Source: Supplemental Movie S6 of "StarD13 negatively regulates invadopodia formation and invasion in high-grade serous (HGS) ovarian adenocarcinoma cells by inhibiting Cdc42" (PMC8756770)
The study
The authors deplete StarD13, a protein known from other tumours as a GAP (switch-off factor) for the small GTPases RhoA and Cdc42, in human ovarian cancer lines. They test effects on migration, adhesion, invasion and invadopodia, the actin-rich protrusions that degrade matrix.

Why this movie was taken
It belongs to a set of live recordings of Cdc42 activity in control and StarD13-depleted cells. Here a SKOV-3 cell received StarD13 siRNA, then a Cdc42 FRET biosensor, and was imaged with a 63x objective. The picture is the FRET image divided by the CFP (donor) image, masked to the cell; a higher ratio means more active (GTP-bound) Cdc42. No colour key is printed; blue is presumably low and yellow, red and white high. Left: whole cell. Upper right: magnified area of it. The authors treat dot-like spots as potential invadopodia. The printed clock runs from 00:00:00 to 00:02:00 (apparently 2 min) over 13 frames, about 10 s apart if evenly spaced. No scale bar.

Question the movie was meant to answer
Where in a StarD13-depleted cell is Cdc42 active, and does this change over time?

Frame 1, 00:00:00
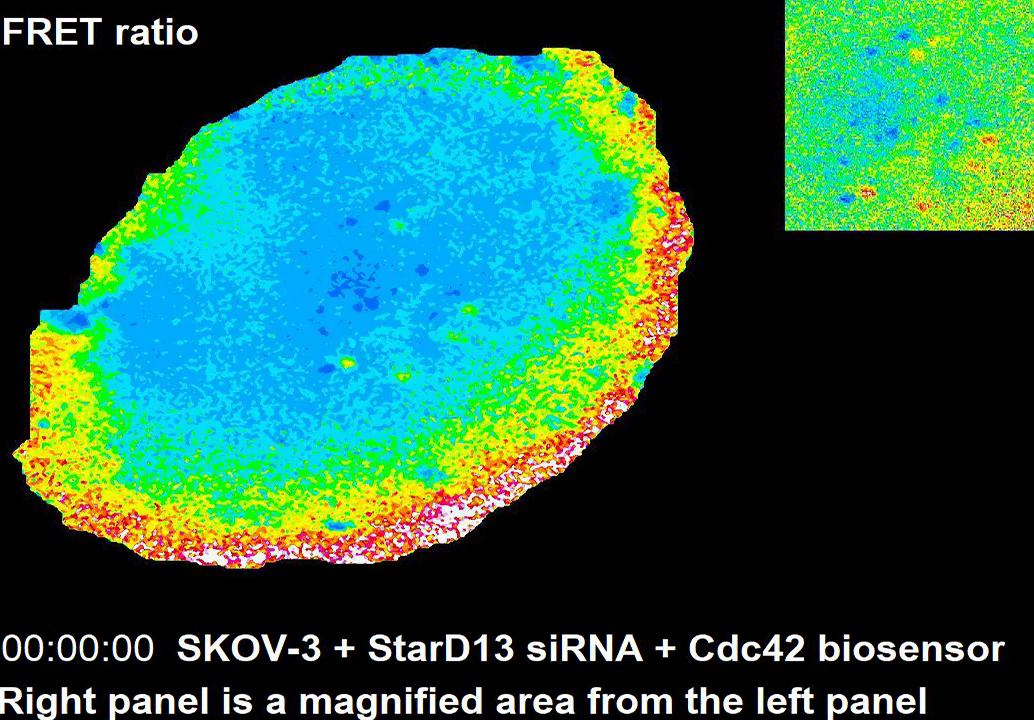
Cdc42 in this SKOV-3 ovarian cancer cell appears unevenly active, with the highest FRET/CFP ratio in a rim along one long side and around both ends, and a much lower ratio in the cell body. Cdc42 works as a membrane switch: GEFs load it with GTP, GAPs speed hydrolysis back to GDP, and GDI holds inactive Cdc42 in the cytosol. When active, it drives N-WASP and Arp2/3 to branch actin, which in other cells builds invadopodia (PMC7480108). StarD13 is one candidate off-switch, so its depletion should let active Cdc42 persist or spread, though this one cell cannot show that the level is raised.

The rim fades inward and is weak on the opposite side, so the cell looks polarised. But the ratio is highest where the donor images of the same cell (Movie S5) are dimmest, and dividing weak signals at thin edges is known to create false ratios (PMC8418531), so the rim is not secure evidence of activity.

In the quiet central region, about ten low-ratio spots lie exactly on clusters of sensor seen in the donor images, and five or six high-ratio spots stand among them, at least three displaced from a low partner by the same distance and direction. Misaligned donor and FRET images explain this better than separately moving vesicles. The authors read such spots as potential invadopodia; without an actin, cortactin or matrix-degradation marker, their identity is open.

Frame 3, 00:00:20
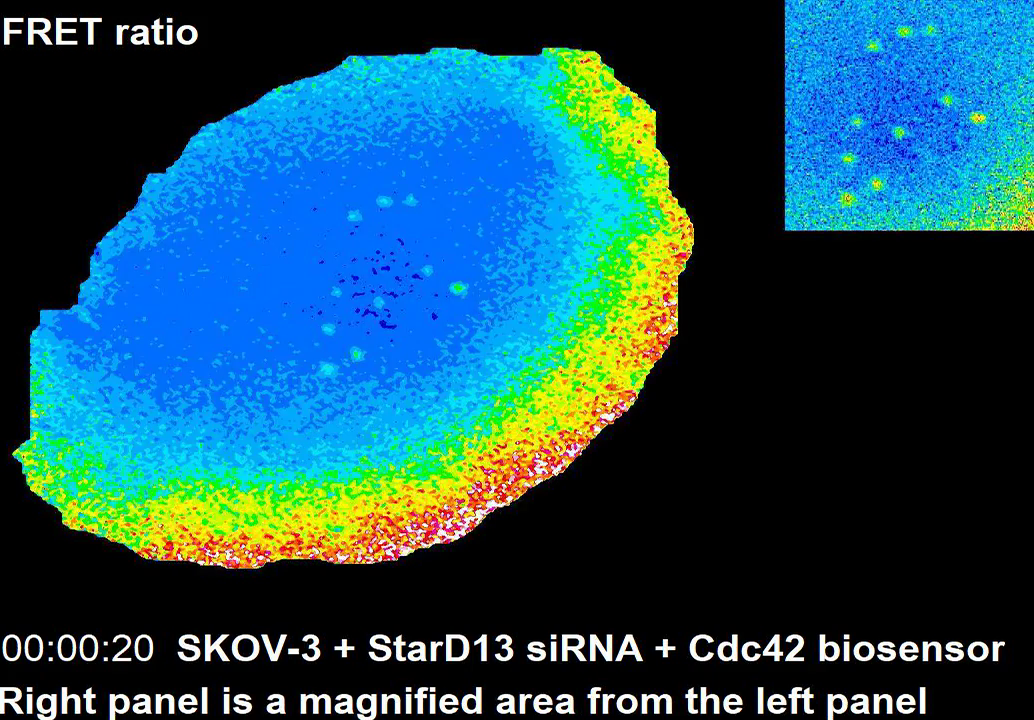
The cell keeps its apparent Cdc42 activity biased to the same long side, while the FRET/CFP ratio falls over the body and nearly disappears from the opposite margin. The active rim briefly strengthened and widened at 10 s, then weakened to about or below its starting level. Other GAPs could still switch Cdc42 off without StarD13, but a fall this broad could equally come from a background or focus change, so I would not call it inactivation. Acceptor bleaching is a poorer explanation, because the acceptor images of the same cell (Movie S5) do not dim by 20 s. The traced outline is identical throughout, so it probably cannot report protrusion.

The central spots are real, lasting structures: about nine high-ratio spots at 10 s sit almost in place at 20 s, each on a cluster bright in both donor and acceptor. These are accumulations of sensor, which may be local pools of active Cdc42 at adhesive or invadopodial sites, or vesicles.

The same clusters were low-ratio spots at 0 s. The sensor was already there in both channels, so the switch from low to high more likely means that the donor and FRET images now line up than that Cdc42 switched on in all of them at once.

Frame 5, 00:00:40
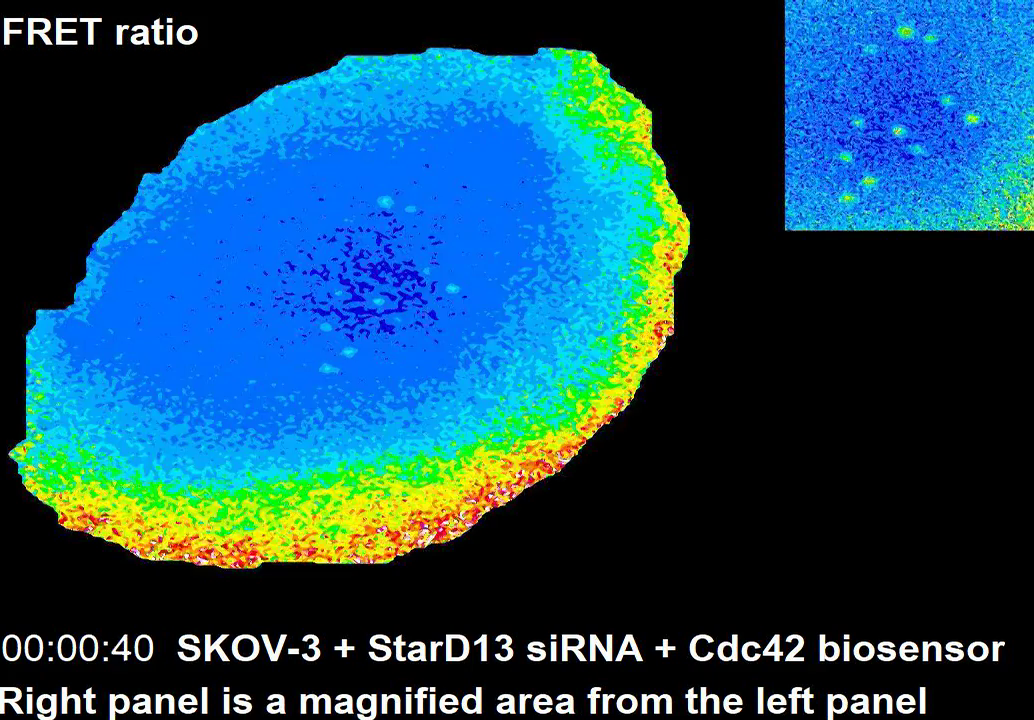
The cell keeps its apparent Cdc42 activity concentrated along the same long side and both ends, but the ratio over the whole cell rises slightly at 30 s, then falls at 40 s, narrowing the active rim and deepening the low centre. Rim, body and opposite margin change together, whereas local GEF or GAP action should change one region first. The rebound at 30 s also rules out acceptor bleaching alone, and at 40 s the donor signal rises even outside the cell (about 7% in Movie S5), so changing illumination or background is more likely than cell-wide Cdc42 switching. The traced outline moves sideways as one rigid piece at 30 s and keeps its shape, so it still shows no protrusion.

Most of the central spots persist, while one fades and a faint new one appears. A few shift slightly in different directions in the ratio, but the sensor clusters beneath them stay essentially still, and the cluster under the fading spot remains. The small shifts therefore probably come from noise or imperfect alignment rather than travel. Clusters this steady fit anchored sites such as invadopodia, or vesicles that are not moving; their identity remains untested.

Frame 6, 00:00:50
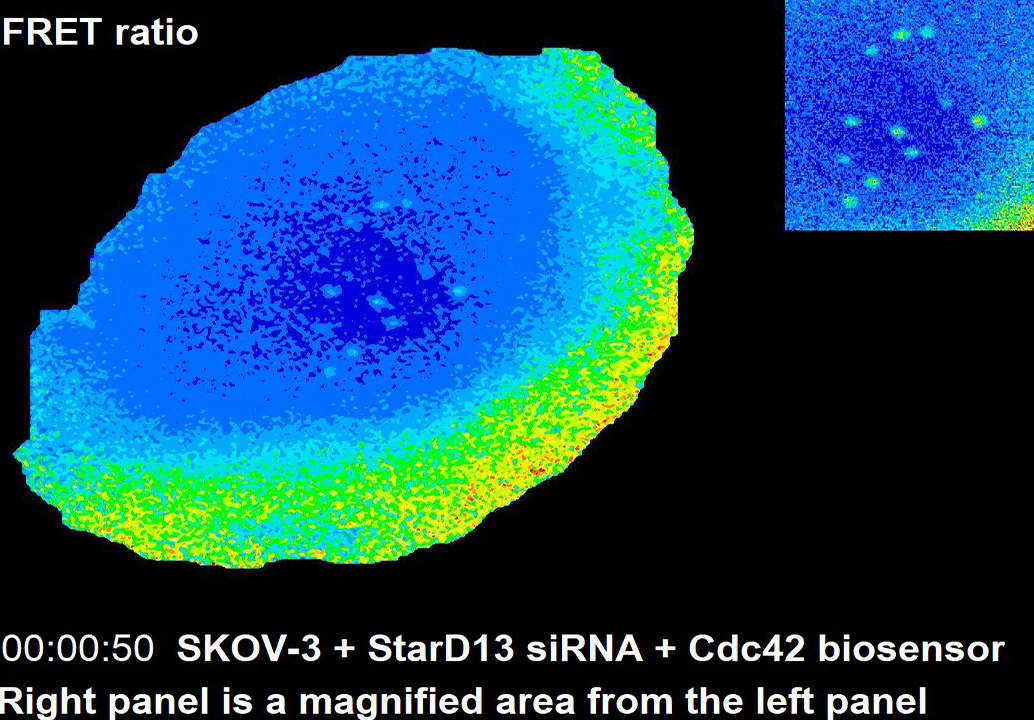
The cell keeps its apparent Cdc42 activity biased to the same long side, but the pattern no longer changes in unison. The outermost rim loses most of its highest ratios and one end dims, with a low patch at the margin near that end, while the inner flank farther along the rim rises slightly and the centre falls further. Uniform illumination drift alone cannot do this. Local GAP activity at the edge, with active Cdc42 spreading inward, could do it within 10 s. But the donor signal drops by about a tenth even outside the cell at the same moment (Movie S5), so uneven background or a focal shift across a thin margin is at least as likely, and one frame does not establish inactivation. The mask again slides rigidly and shows no protrusion.

About eleven central spots persist as the surrounding ratio drops, so they do not simply follow the bulk signal. Their ratios change, some brightening and others fading, but the sensor clusters beneath them keep their places and most of their donor brightness. So far the clusters behave as nearly stationary sites, which fits anchored structures or resting vesicles better than moving ones.

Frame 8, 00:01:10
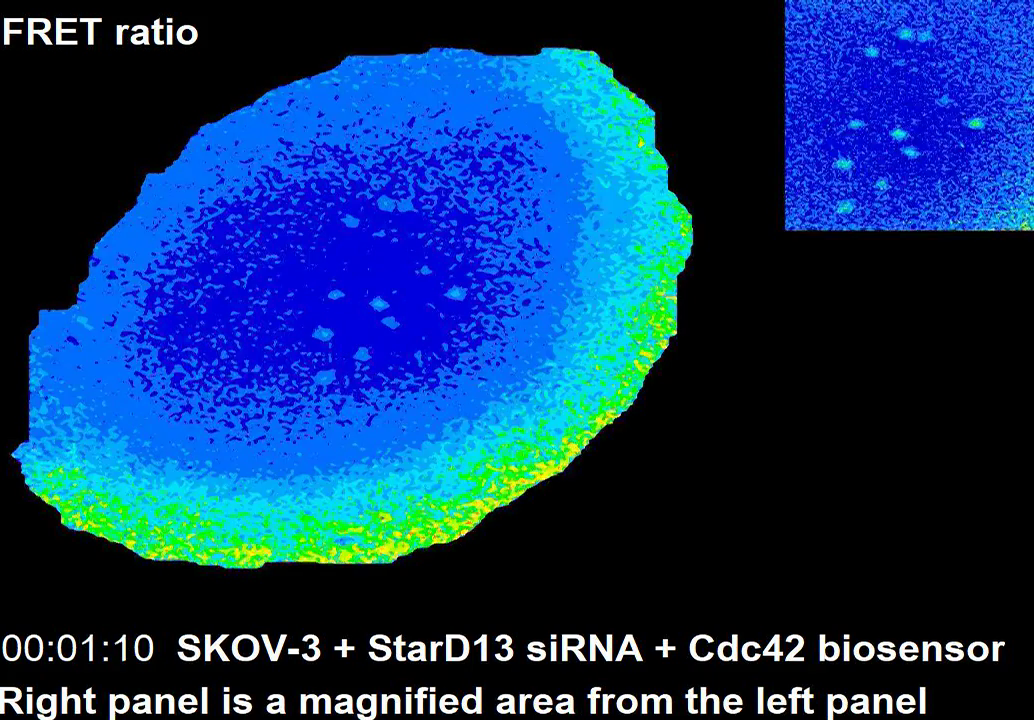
The cell keeps its apparent Cdc42 activity biased to the same long side, but the rim's decline at 50 s did not last. At 60 s the outer margin regains high ratios and its low patch shrinks. By 70 s the rim, body and opposite margin all fall together, and the low centre spreads widely. This reversal weakens my suggestion of edge GAP activity with active Cdc42 spreading inward. The fall at 70 s comes with a jump of about a quarter in donor signal outside the cell (Movie S5), so an illumination or background step is the likeliest cause. Acceptor bleaching is unsupported, since the displayed acceptor signal is higher now than at the start. Rapid Cdc42 cycling remains possible.

About ten central spots persist through the drop. One of a neighbouring pair nearly fades at 60 s and returns at 70 s, yet its sensor cluster stays equally bright throughout, so only the ratio flickered. Some clusters now begin to shift by more than before and in different directions, while others barely move. Such independent movement suits separate vesicles or short-range wandering of invadopodia, and does not show that the spots degrade matrix.

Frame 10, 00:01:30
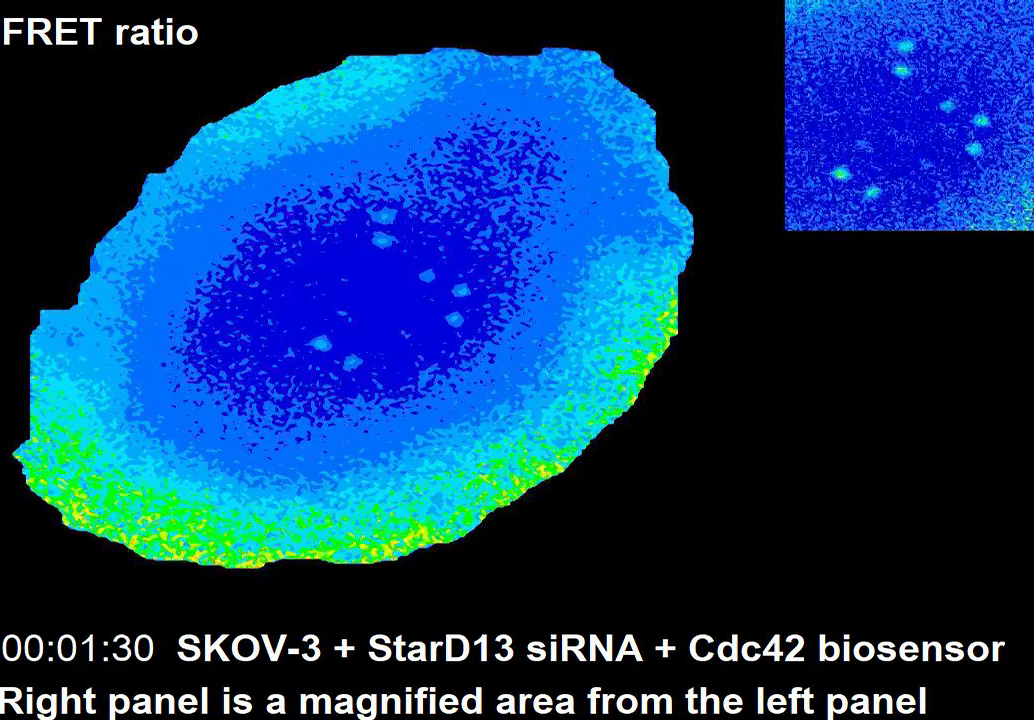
The cell still has its highest apparent Cdc42 activity along the original long side, but the rest of the margin rearranges. By 80 s the ratio falls at one end and rises along the previously quiet opposite margin, and at 90 s that gain spreads along the margin while the other end strengthens. GEFs could be activating Cdc42 at the new margin while GAPs other than StarD13 switch it off at the fading end. In fission yeast, Cdc42 zones compete and alternate, though over 4–6 min (PMC7464287); at fibroblast edges Cdc42 activity fluctuates within a minute, but over micrometres (PMC4766498). Here most of the shift takes 10 s in broad, smooth bands, so changed background or focal tilt is at least as likely.

The ratio spots change membership: several lose their contrast by 90 s, and two appear at 80 s at sites that had none and remain at 90 s. The sensor clusters do not turn over with them. In the donor and acceptor images of the same cell (Movie S5) most clusters whose ratio spot vanishes are still visible, and the two apparent newcomers sit close to clusters that were already there. So this is a change in ratio over standing, slightly moving clusters, from changed Cdc42 activity or from donor and FRET images falling out of step, and it says nothing about the lifetime of the structures.

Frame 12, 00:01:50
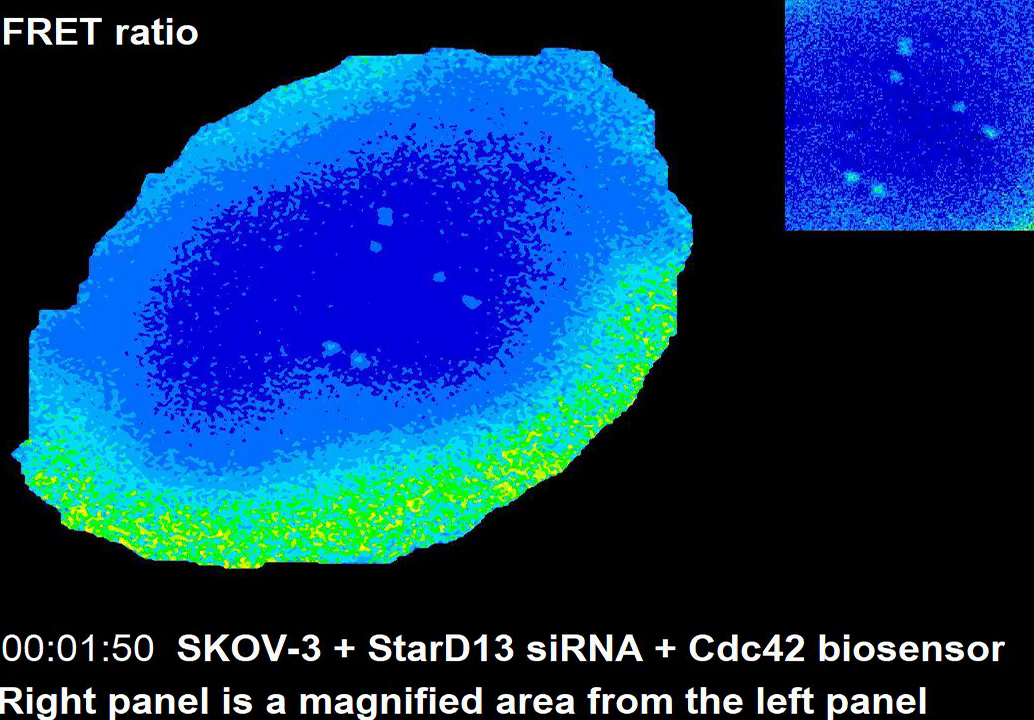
The cell shows strong apparent Cdc42 activity along its original long side again after a brief dip. At 100 s the ratio falls at one end and the low centre spreads. By 110 s the long-side rim has recovered, wider and more even than at 90 s, and pushes the centre's boundary inward there, while the opposite margin stays slightly below its 90 s level. GEFs reactivating Cdc42 beneath that edge could do this. However, the donor signal even outside the cell rises by about a tenth as the ratio falls and drops back as it recovers (Movie S5), so changing illumination or background explains the swing more simply. The fixed outline again reports no protrusion.

The central spots are steadier than before: seven are present at 100 s and six remain at 110 s. Four shift in roughly the same direction, but the sensor clusters do not share that shift, and several ratio spots now sit beside their cluster rather than on it. That pattern points to donor and FRET images drifting slightly out of register, not to cytoplasmic or cortical flow. The clusters themselves still move a little, independently, which fits vesicles; invadopodia remain possible but unproven.

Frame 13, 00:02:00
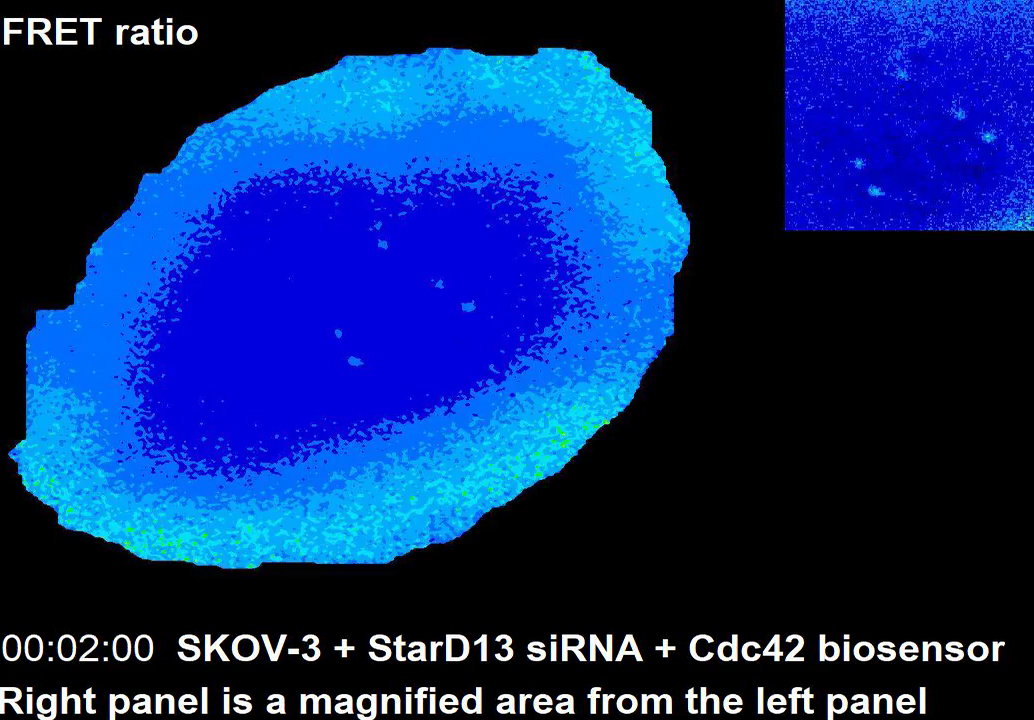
The cell does not hold the high apparent Cdc42 activity seen at 110 s. Within 10 s nearly all the highest ratios vanish from the original long side, while the ratio rises around the nearby end and the adjoining part of the margin. The low centre shifts away from that gain toward the weakened side. GAPs other than StarD13 could switch Cdc42 off at one edge while GEFs activate it at another, but such a broad, smooth swing fits changing background or focal tilt at least as well. The outline slides almost rigidly, so no protrusion confirms either.

Five central ratio spots clearly persist and the sixth fades to a faint remnant. About twenty sensor clusters are still visible in the donor images of the same cell (Movie S5), so the structures have not been lost; most simply no longer stand out in the ratio. Several spots again lie beside their cluster, so their small shifts cannot be read as travel.

Over two minutes, a low centre with raised margins and discrete spots is the lasting pattern. A control cell with the same sensor (Movie S4) also develops a low centre and raised margin, so neither can be assigned to StarD13 loss; it shows only one clear central spot, a difference that needs many cells.

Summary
Cdc42 is a membrane switch: GEFs load it with GTP, GAPs such as StarD13 speed its return to GDP, and active Cdc42 can drive N-WASP and Arp2/3 to branch actin. In this StarD13-depleted cell, the ratio is highest in a broad rim along one long side and both ends at 0 s, and low over the body. The rim stays biased to that side through 110 s while the ratio falls unevenly, with partial rebounds at 30, 60 and 110 s. At 80–90 s one end fades and the opposite margin rises; by 120 s rim and centre are far below their starting levels. In the raw channels of the same cell (Movie S5) the displayed acceptor signal rises and the donor does not fall, so acceptor bleaching is a poor explanation. Several of the steps coincide with donor changes outside the cell, which favours background, illumination or focus, though Cdc42 inactivation remains possible. About ten compact central ratio spots are present at 40 and 70 s, seven at 90 s, and five plus a remnant at 120 s, while about twenty sensor clusters beneath them persist. The traced outline is one fixed shape and cannot show protrusion.

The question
The movie answers this only in part. Taken at face value, Cdc42 is most active at the cell margin, especially one long side (0, 40 and 70 s), and in discrete spots over a quiet centre (clearest at 40, 70 and 90 s). But the ratio is highest where the donor is dimmest in every frame, and thin edges can give false ratios (PMC8418531), so the rim is the weaker claim. The pattern does change, yet broad 10 s swings also fit imaging changes. The spots lie on or beside sensor clusters; they cannot be called invadopodia without an actin, cortactin or matrix-degradation marker. A luciferase control cell (Movie S4) also has a low centre and raised margin, with a ratio that rises over 70 s, and one clear central spot instead of about ten. That difference fits the finding in lung cancer cells that StarD13 loss raises Cdc42 activity and invadopodia (PMC7487901), but one cell each, with no colour key, cannot establish it here.

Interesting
1. Central ratio spots come and go within tens of seconds while the clusters beneath them remain, nearly still until about 50 s and then shifting slightly. The clusters may be sensor-carrying vesicles or anchored invadopodia; I am fairly confident that spot loss is not loss of the structure, but not of its identity. Invadopodia in melanoma cells can last an hour or more (PMC4103095). Co-imaging Tks5 or cortactin, endosomal Rabs and fluorescent gelatin, preferably in TIRF, would separate these.

2. About ten clusters are low-ratio at 0 s but mostly high-ratio 10 s later. Rapid local Cdc42 activation is possible, but misaligned donor and FRET images are likelier, since the sensor was already there and several high spots are displaced equally from low ones. Simultaneous two-camera acquisition would decide this, alongside a sensor that cannot bind active Cdc42.

3. Opposite margins gain and lose ratio in different places at 80–120 s. This could be competition between Cdc42 zones, with GAPs other than StarD13 still working; I have low confidence in it. Longer recordings of control, depleted and StarD13-rescued cells, with even background subtraction and the same binding-dead sensor, would test it.

